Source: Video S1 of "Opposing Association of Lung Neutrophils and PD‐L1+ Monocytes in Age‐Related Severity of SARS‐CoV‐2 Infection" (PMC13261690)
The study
The authors infect mice carrying human ACE2 with SARS-CoV-2 and study neutrophils and monocytes in the lung and blood, in younger and old animals and in patient samples. Part of the work is two-photon live imaging of freshly explanted lung lobes kept at 37°C in oxygenated medium.

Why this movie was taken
It is the non-infected condition, to be compared with movies of infected lungs. The mouse is ACE2-RGB-Mac, which combines mApple, EGFP and ECFP reporters. Red (R+): neutrophils. Cyan (RGB+): monocytes and alveolar macrophages. Green (RG+): interstitial macrophages. Gray: lung tissue structures (CARS signal, according to the caption). Coloured lines are representative neutrophil tracks ('dragon tails') added with Imaris. Single panel; 2D projection of five planes 3 µm apart. Stacks were taken every 30 s according to the methods; the file has more frames than that implies, so some may be repeated or interpolated. The printed clock runs from 0 to 14 min. There is a scale bar, but its length is not given.

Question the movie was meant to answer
How do neutrophils behave over time in the lung of a non-infected mouse, and do individual cells differ?

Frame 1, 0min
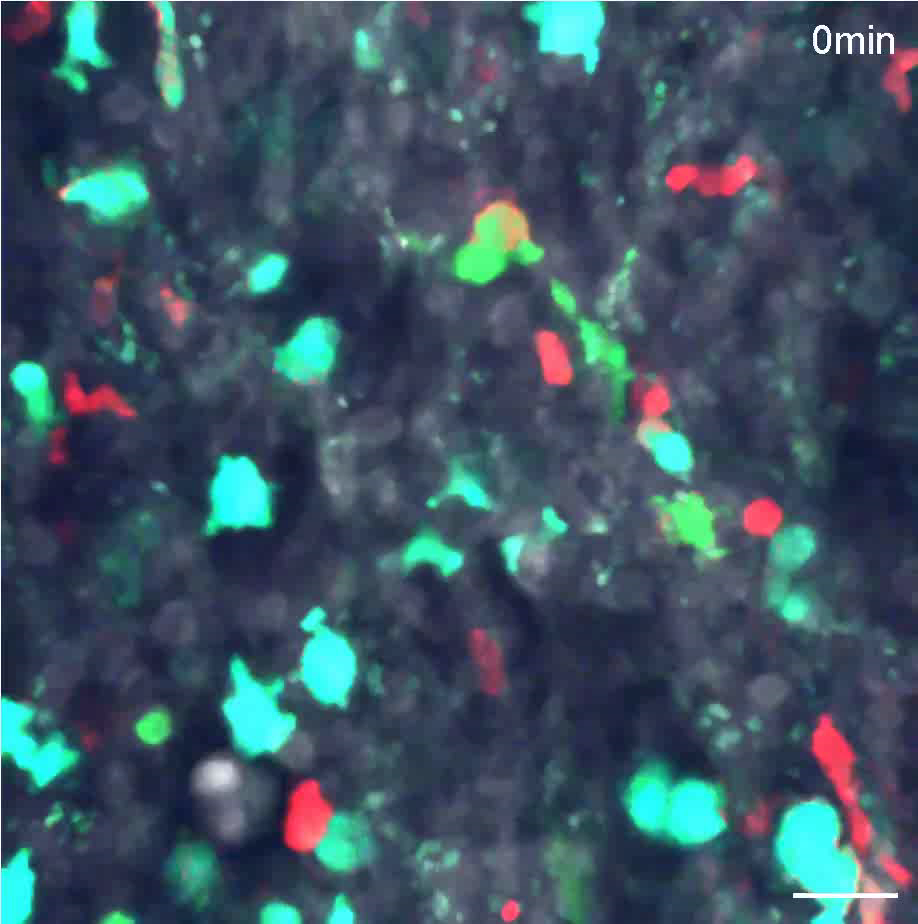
The healthy lung already holds a resident immune population, and here it sits in a freshly explanted lobe. Thin alveolar walls, outlined by CARS, surround airspaces, probably some of the darker gaps. Alveolar macrophages normally patrol those airspaces and interstitial macrophages occupy the walls. Neutrophils and monocytes arrive by blood, and in the intact lung many neutrophils linger in capillaries narrower than themselves, squeezing through by deforming. In an explant the heart no longer drives flow, so sustained displacement would more likely reflect crawling, although tissue drift could also carry cells.

At the start, neutrophils, identified by mApple alone, are scattered singly rather than clustered, as expected without infection. Their shapes already differ: some are round, some short rods, and others long or bent, such as the one drawn out near the large triple-reporter cells at the lower right. The elongated cells may be crawling or moulded by capillaries; vessels are unlabelled, so their compartment is uncertain. Large, bright triple-reporter cells are probably mostly alveolar macrophages, smaller ones possibly monocytes. Irregular mApple/EGFP interstitial macrophages lie close to several neutrophils, though projection could make separate cells appear to touch. Shape alone cannot reveal motility; the movie will test whether these neutrophils stay put, probe locally or migrate, and whether they behave alike.

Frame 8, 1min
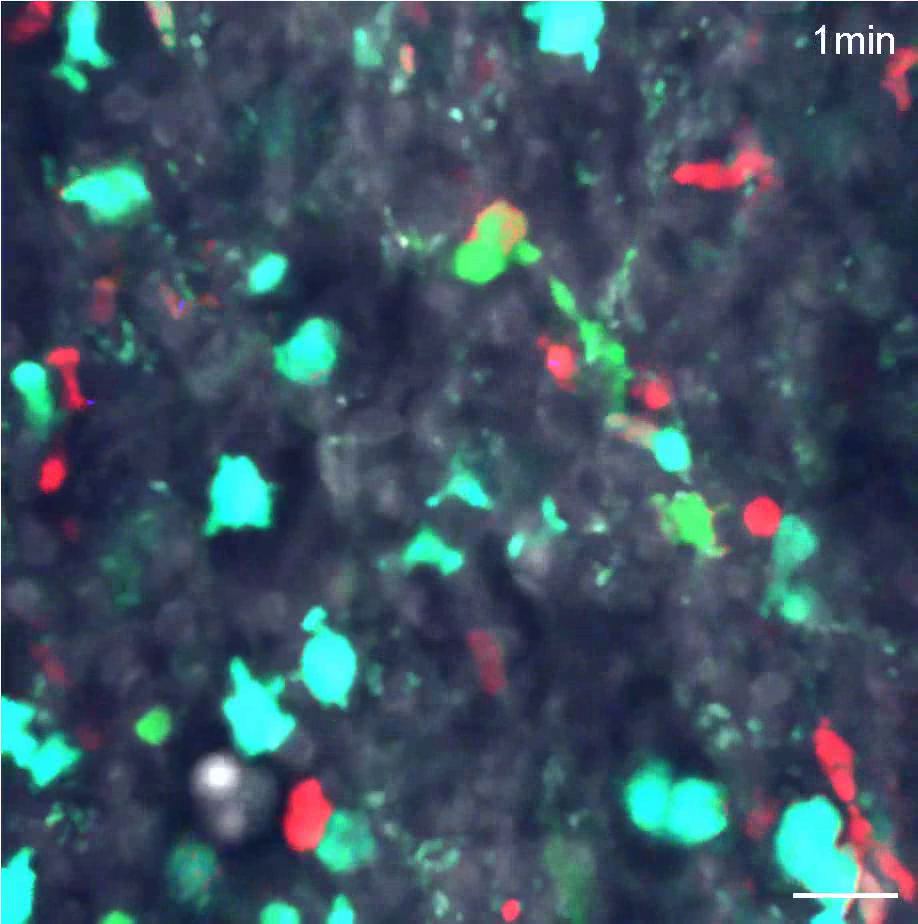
Neutrophils in this uninfected lung already behave differently from one another. Neighbouring macrophages hold position, so tissue drift cannot explain the changes, and the earlier caution about drift can be relaxed for this minute. On the left, a bent neutrophil beside a triple-reporter cell swings from lying crosswise to upright, while a compact mApple cell brightens just below it. The rod-shaped neutrophil beside the elongated interstitial macrophage shrinks to a faint spot, then reappears rounded with a small protrusion, probably by contracting or dipping out of the imaged planes. The long upper-right neutrophil extends a ragged front at one end while its other end barely follows.

Such remodelling fits actin-driven protrusion and myosin-driven contraction, perhaps within capillaries, but net displacement is still small, closer to probing than migration. Round neutrophils, including the one near the spiky interstitial macrophage, stay still. At the top left, an elongated cell carrying mixed reporters, possibly a monocyte, withdraws toward the field edge, so motility is not limited to neutrophils.

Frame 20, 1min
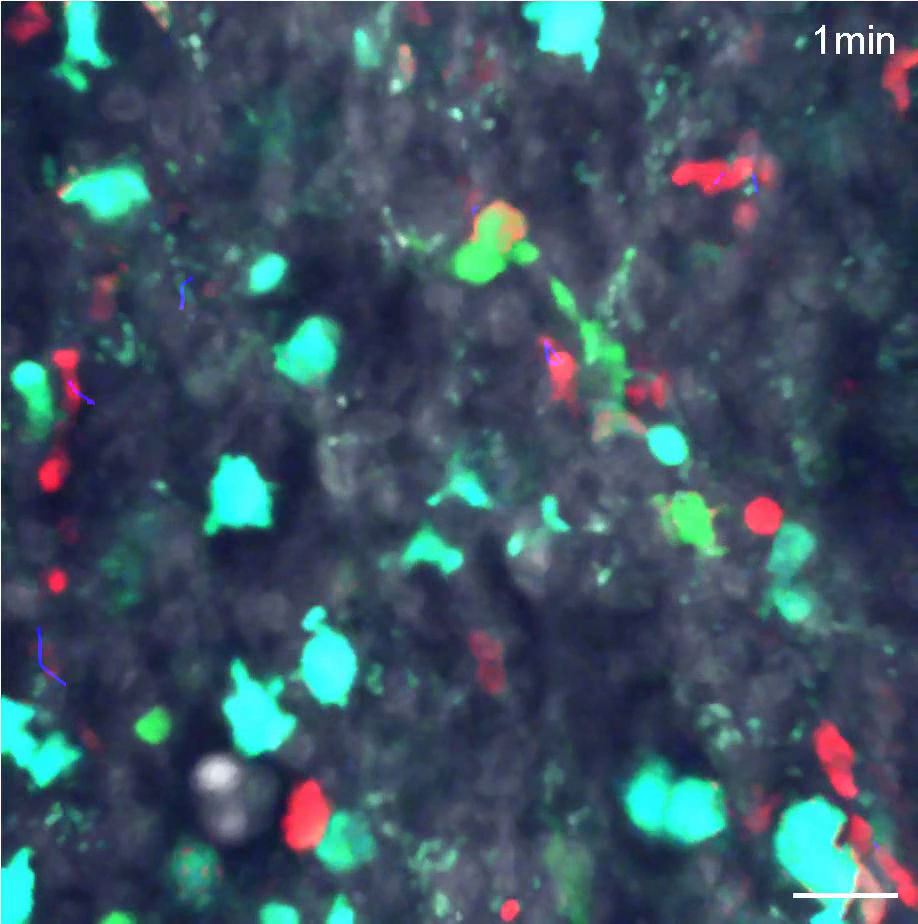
Over roughly one 30 s stack interval, motile neutrophils keep reshaping beside others that stay put, with no common direction. Next to the elongated interstitial macrophage, one neutrophil stretches a thin tip upward and a tail downward, while its round partner on the other side spreads into a dimmer, lobed shape. This is probably protrusion through a narrow space, although tilting through the planes would also dim it. The pale mixed-reporter cell beneath reaches further from its oval neighbour and now lies across the macrophage's lower end, while the macrophage itself holds its place.

On the left, a compact mApple cell appears below the two neutrophils. The faint cell lower down is still visible at the same moment, so this is probably another one rising into the planes, unless both are parts of one cell. At the upper right, a dim mApple lobe appears just below the long neutrophil. The round neutrophil by the spiky macrophage remains fixed.

At the lower right, a gap now splits the drawn-out neutrophil, so my earlier single cell is probably two or more, unless a thin bridge lies out of plane.

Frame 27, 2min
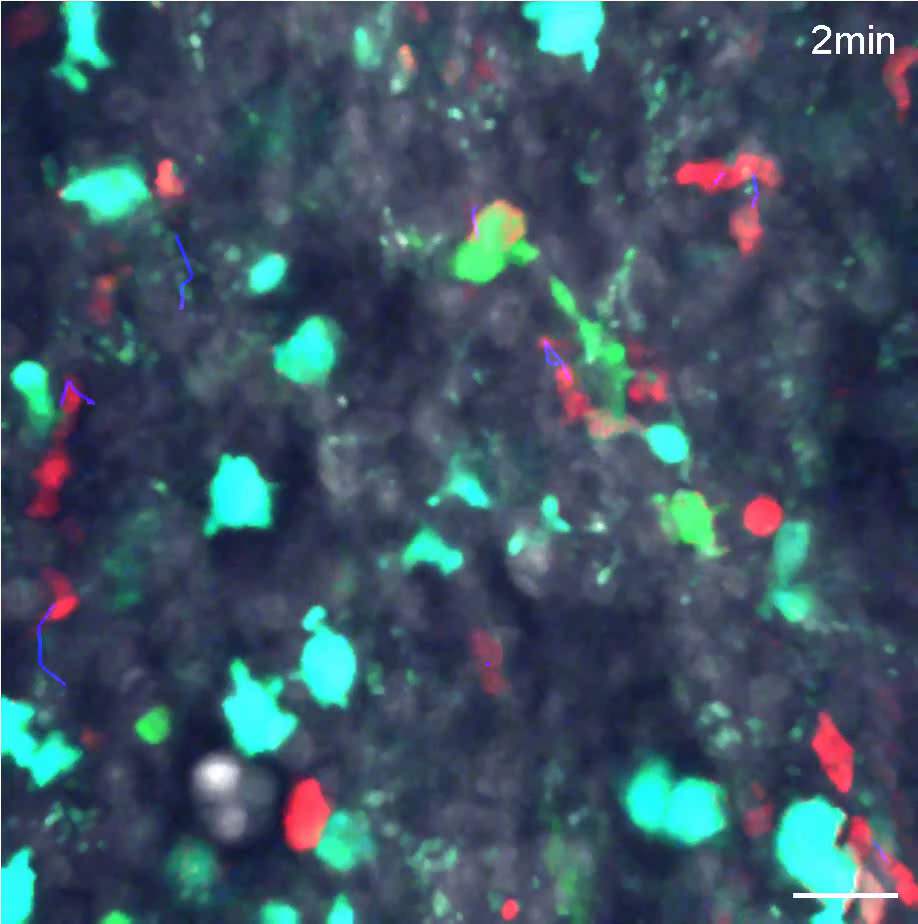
Several neutrophils now shift their cell bodies rather than just probing, within about one stack interval, while others remain anchored. On the left, the upright neutrophil loses its broad upper end and thins as mApple extends downward through its neighbour, as if the rear contracts while the front advances. Whether this is one stretched cell or two in a chain is unclear. Beside the interstitial macrophage, the neutrophil's bulk slides downward, leaving a thin tail above. The tip I described there now looks like a trailing end, probably squeezing along a capillary or wall.

The compact lower-left neutrophil stretches into a bent form whose bulk lies lower than before; its track comes from the faint cell below, but may join two cells. Another neutrophil appears beside the upper-left triple-reporter cell. Its track leads back to a small dim neutrophil that lay more than a scale bar away until 1 min and then faded, so this is probably that cell crawling fast while partly out of plane, though a different one could have risen into view. At the upper right, the dim mApple lobe brightens and extends downward. Round neutrophils stay fixed, and directions remain mixed, arguing against coordinated recruitment here.

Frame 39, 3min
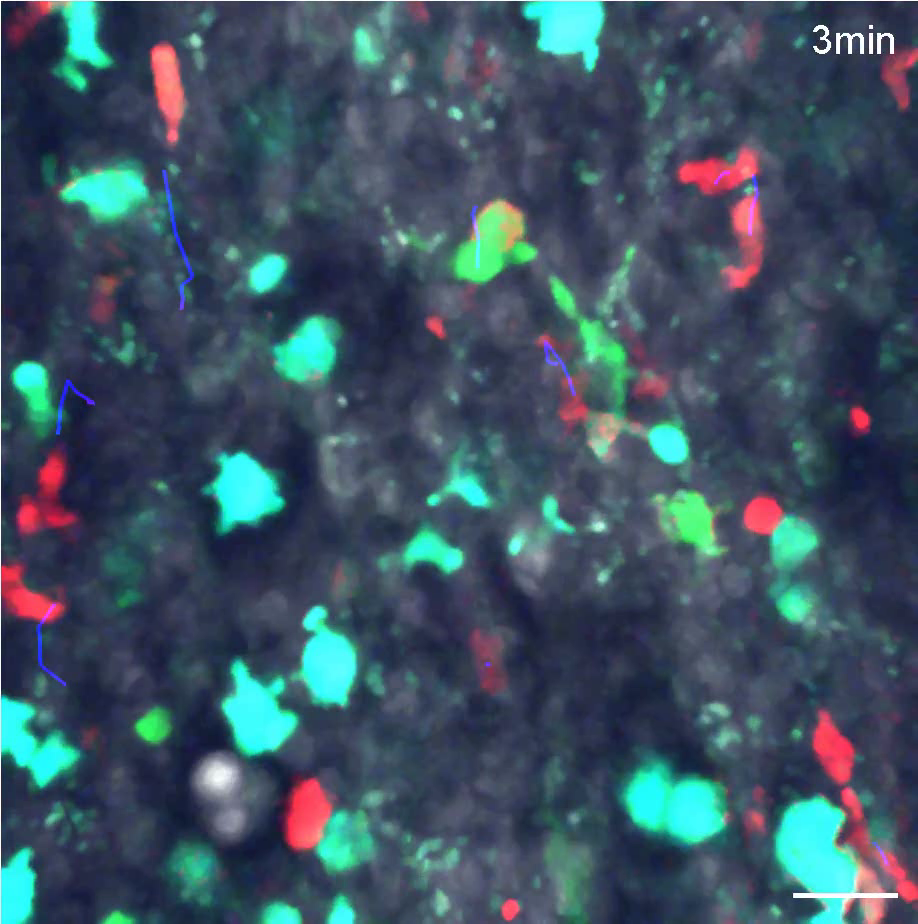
One neutrophil now clearly migrates. The small cell that had come into view beside the upper-left triple-reporter cell emerges as a teardrop, wide in front with a narrow tail, then becomes a straight rod well past that neighbour. It keeps one heading over two successive steps, covering roughly half a scale bar each time. A broad front and tapered rear fit amoeboid crawling, with actin pushing ahead and myosin retracting the tail. Its straight, slim shape suggests a narrow channel, perhaps a capillary.

Others move differently. The left neutrophil withdraws its upper end and splays into several lobes below, as if testing branches, while the one beneath stretches toward the field edge. At the upper right, the lower arm lengthens and hooks. The neutrophil beside the interstitial macrophage dims and shortens, probably leaving the planes. The round neutrophils stay put.

A stellate triple-reporter cell puts out new points without relocating, so resident phagocytes survey in place. Small mApple spots newly appear, possibly tips of neutrophils entering the planes.

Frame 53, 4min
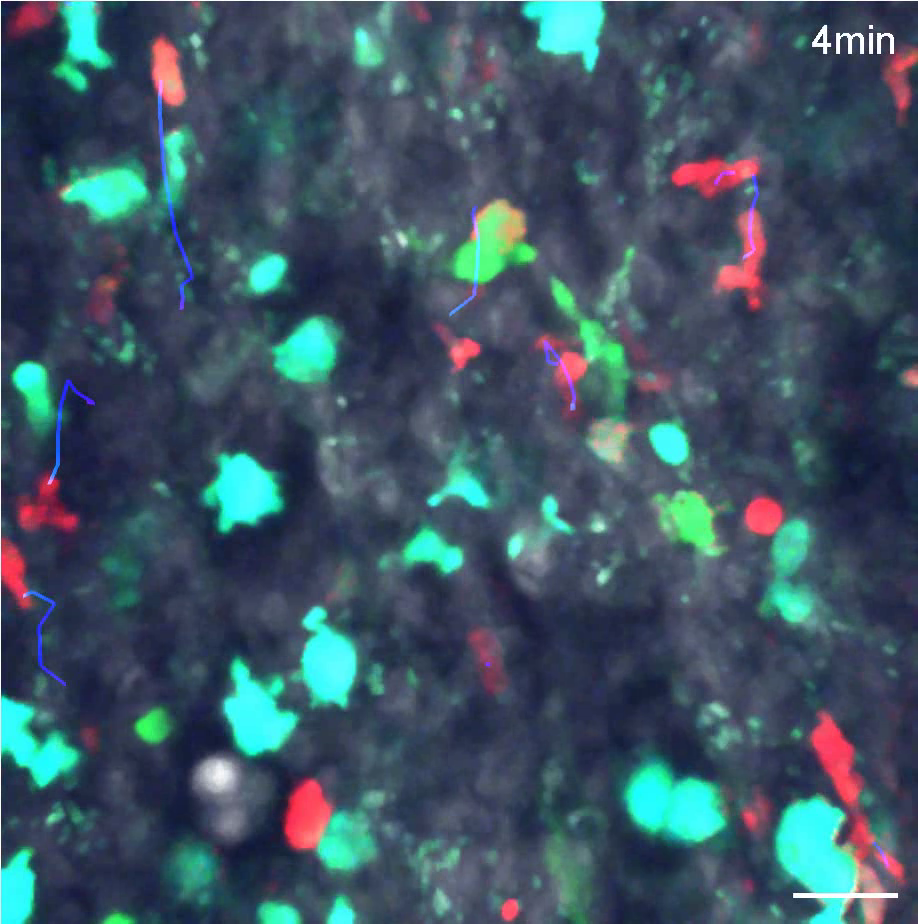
Neutrophils now switch modes within single steps: the fast migrator stalls while others turn back or start moving. The rod-shaped neutrophil at the upper left advances much less than before, broadening and then shortening. A small triple-reporter cell, possibly a monocyte, appears in its wake and stretches along the same line, supporting a shared channel such as a capillary, though following by chance is possible.

My suggestion that the neutrophil beside the interstitial macrophage was leaving the planes looks wrong: it brightens as a long body, then its bulk gathers back near the upper end, probably a polarity reversal, unless a second cell moved in. Below the rounded interstitial macrophage, a small mApple spot lengthens into a rod and then a lobed cell, supporting the entering-tip idea.

At the upper right, the hooked arm forks, as if competing protrusions test two routes. The lower-left neutrophil slides toward the field edge, and a small one on the right disappears. Round neutrophils remain fixed.

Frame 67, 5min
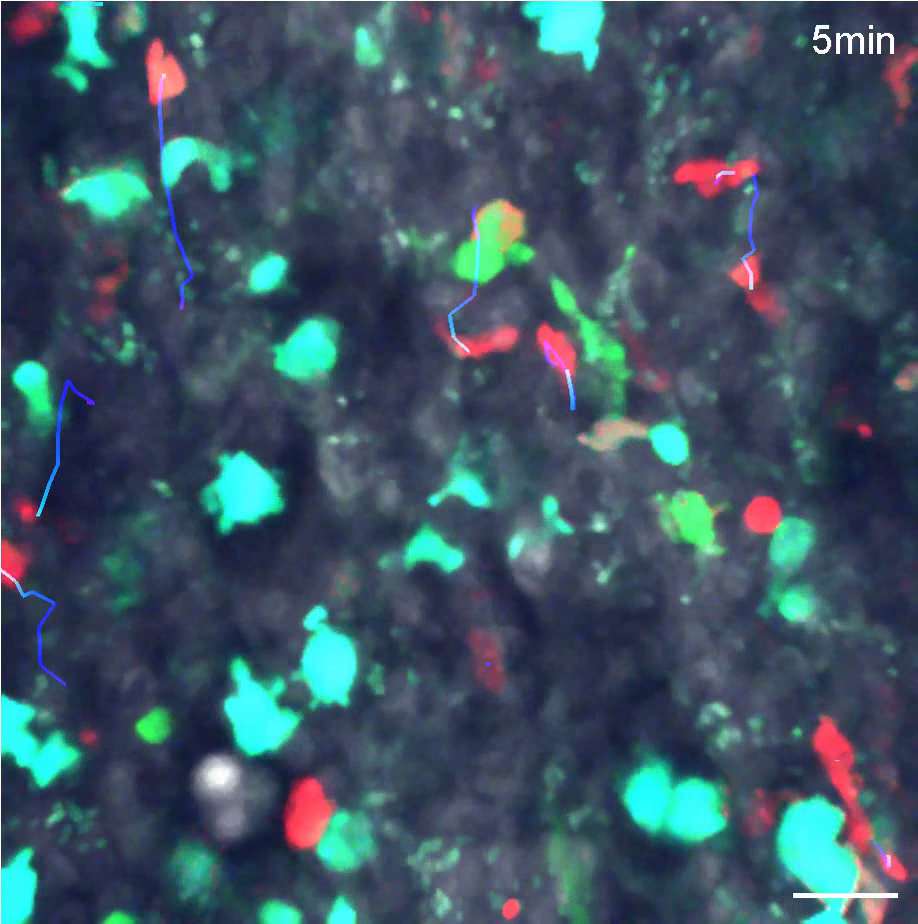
Motile neutrophils now commit to routes after probing, while the fast migrator stays stalled and broadens. A second outline begins to show along its side, so two overlapping neutrophils are possible. Below the rounded interstitial macrophage, the lobed neutrophil extends sideways into a curved rod over two successive steps, trailing a faint tail. Its bend follows a rounded CARS-outlined structure, so a wall or capillary probably steers it. The neutrophil beside the elongated macrophage gathers into its upper end and loses its lower tail, supporting a polarity reversal.

At the upper right, the connecting arm vanishes and the lower part moves away while the upper part stays, so what I treated as one forked neutrophil was probably two. On the left, the lobed neutrophil shrinks to a spot, probably leaving the planes.

At the field edge ahead of the migrator, a dim mixed-reporter cell, possibly a monocyte, comes into view heading toward it. The small triple-reporter cell arches sideways, off the migrator's line, which weakens the shared-channel idea. A pale mixed-reporter cell stretches toward an oval triple-reporter neighbour; contact is uncertain in projection. Round neutrophils remain fixed.

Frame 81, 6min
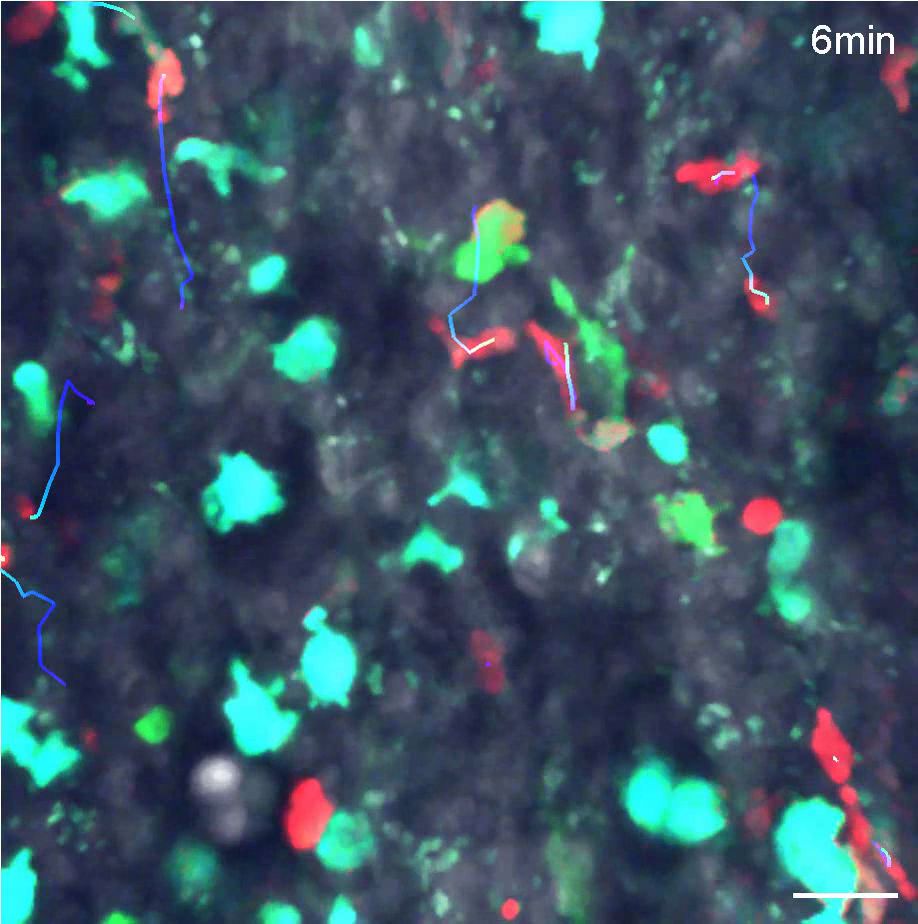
Motile neutrophils now push forward and then pull back, so active remodelling yields little net travel. The curved neutrophil below the rounded interstitial macrophage first extends until it meets the one beside the elongated macrophage, at least in projection, then retracts and sprouts a short side lobe. That neighbour meanwhile draws out into a thin spindle. A blocked path or contact-triggered repolarisation could explain the retreat, but independent probing fits too. The two separate again, so there is no sign of clustering.

At the upper left, a slim mApple body stretches along the stalled migrator's earlier heading and then shortens. It lies beside the migrator's rounder outline, so it is probably a second, overlapping neutrophil. The mixed-reporter cell that entered at the field edge draws out a thin process that reaches the pair. The lower neutrophil at the upper right pulls in its rear and inches away. At the lower right, narrow necks now divide the chain, strengthening the several-cell reading, though one squeezed cell remains possible.

The arched triple-reporter cell unfolds into branches, and the pale mixed-reporter cell draws back from its oval neighbour. Round neutrophils stay fixed.

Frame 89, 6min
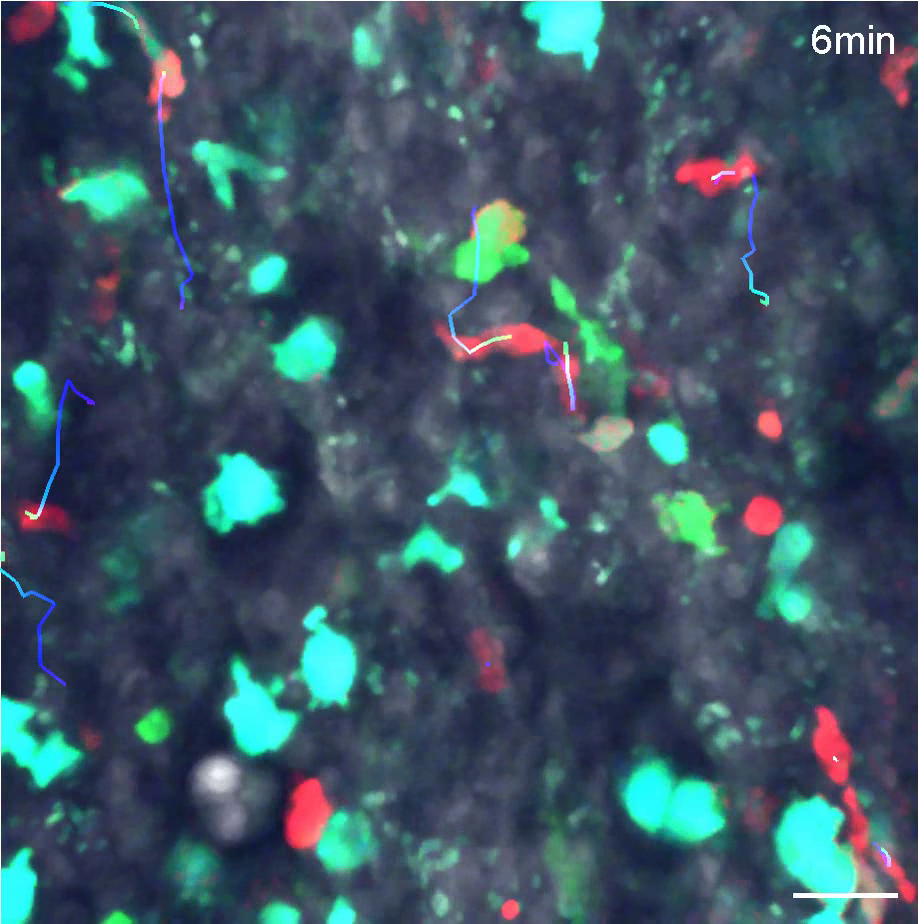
The curved neutrophil below the rounded interstitial macrophage renews its advance within a single imaging step. It re-extends along the route it had just abandoned, and its widest part now sits at the front, as if the cell body is following the protrusion. It again meets the neutrophil beside the elongated macrophage in projection, which makes a lasting block less likely and oscillating protrusion more so. The neighbour seems to give up its upper end, but overlap hides the boundary, so mApple could belong to either cell.

At the upper right, the lower neutrophil vanishes and a compact mApple cell appears more than a scale bar farther along its general heading. It could be the same cell after a fast dash, or a different one rising into the planes.

On the left, the neutrophil that had shrunk to a spot lengthens sideways, consistent with re-entry, while the one at the field edge leaves. The branched triple-reporter cell refolds into a V without relocating. Round neutrophils and the stalled migrator barely change.

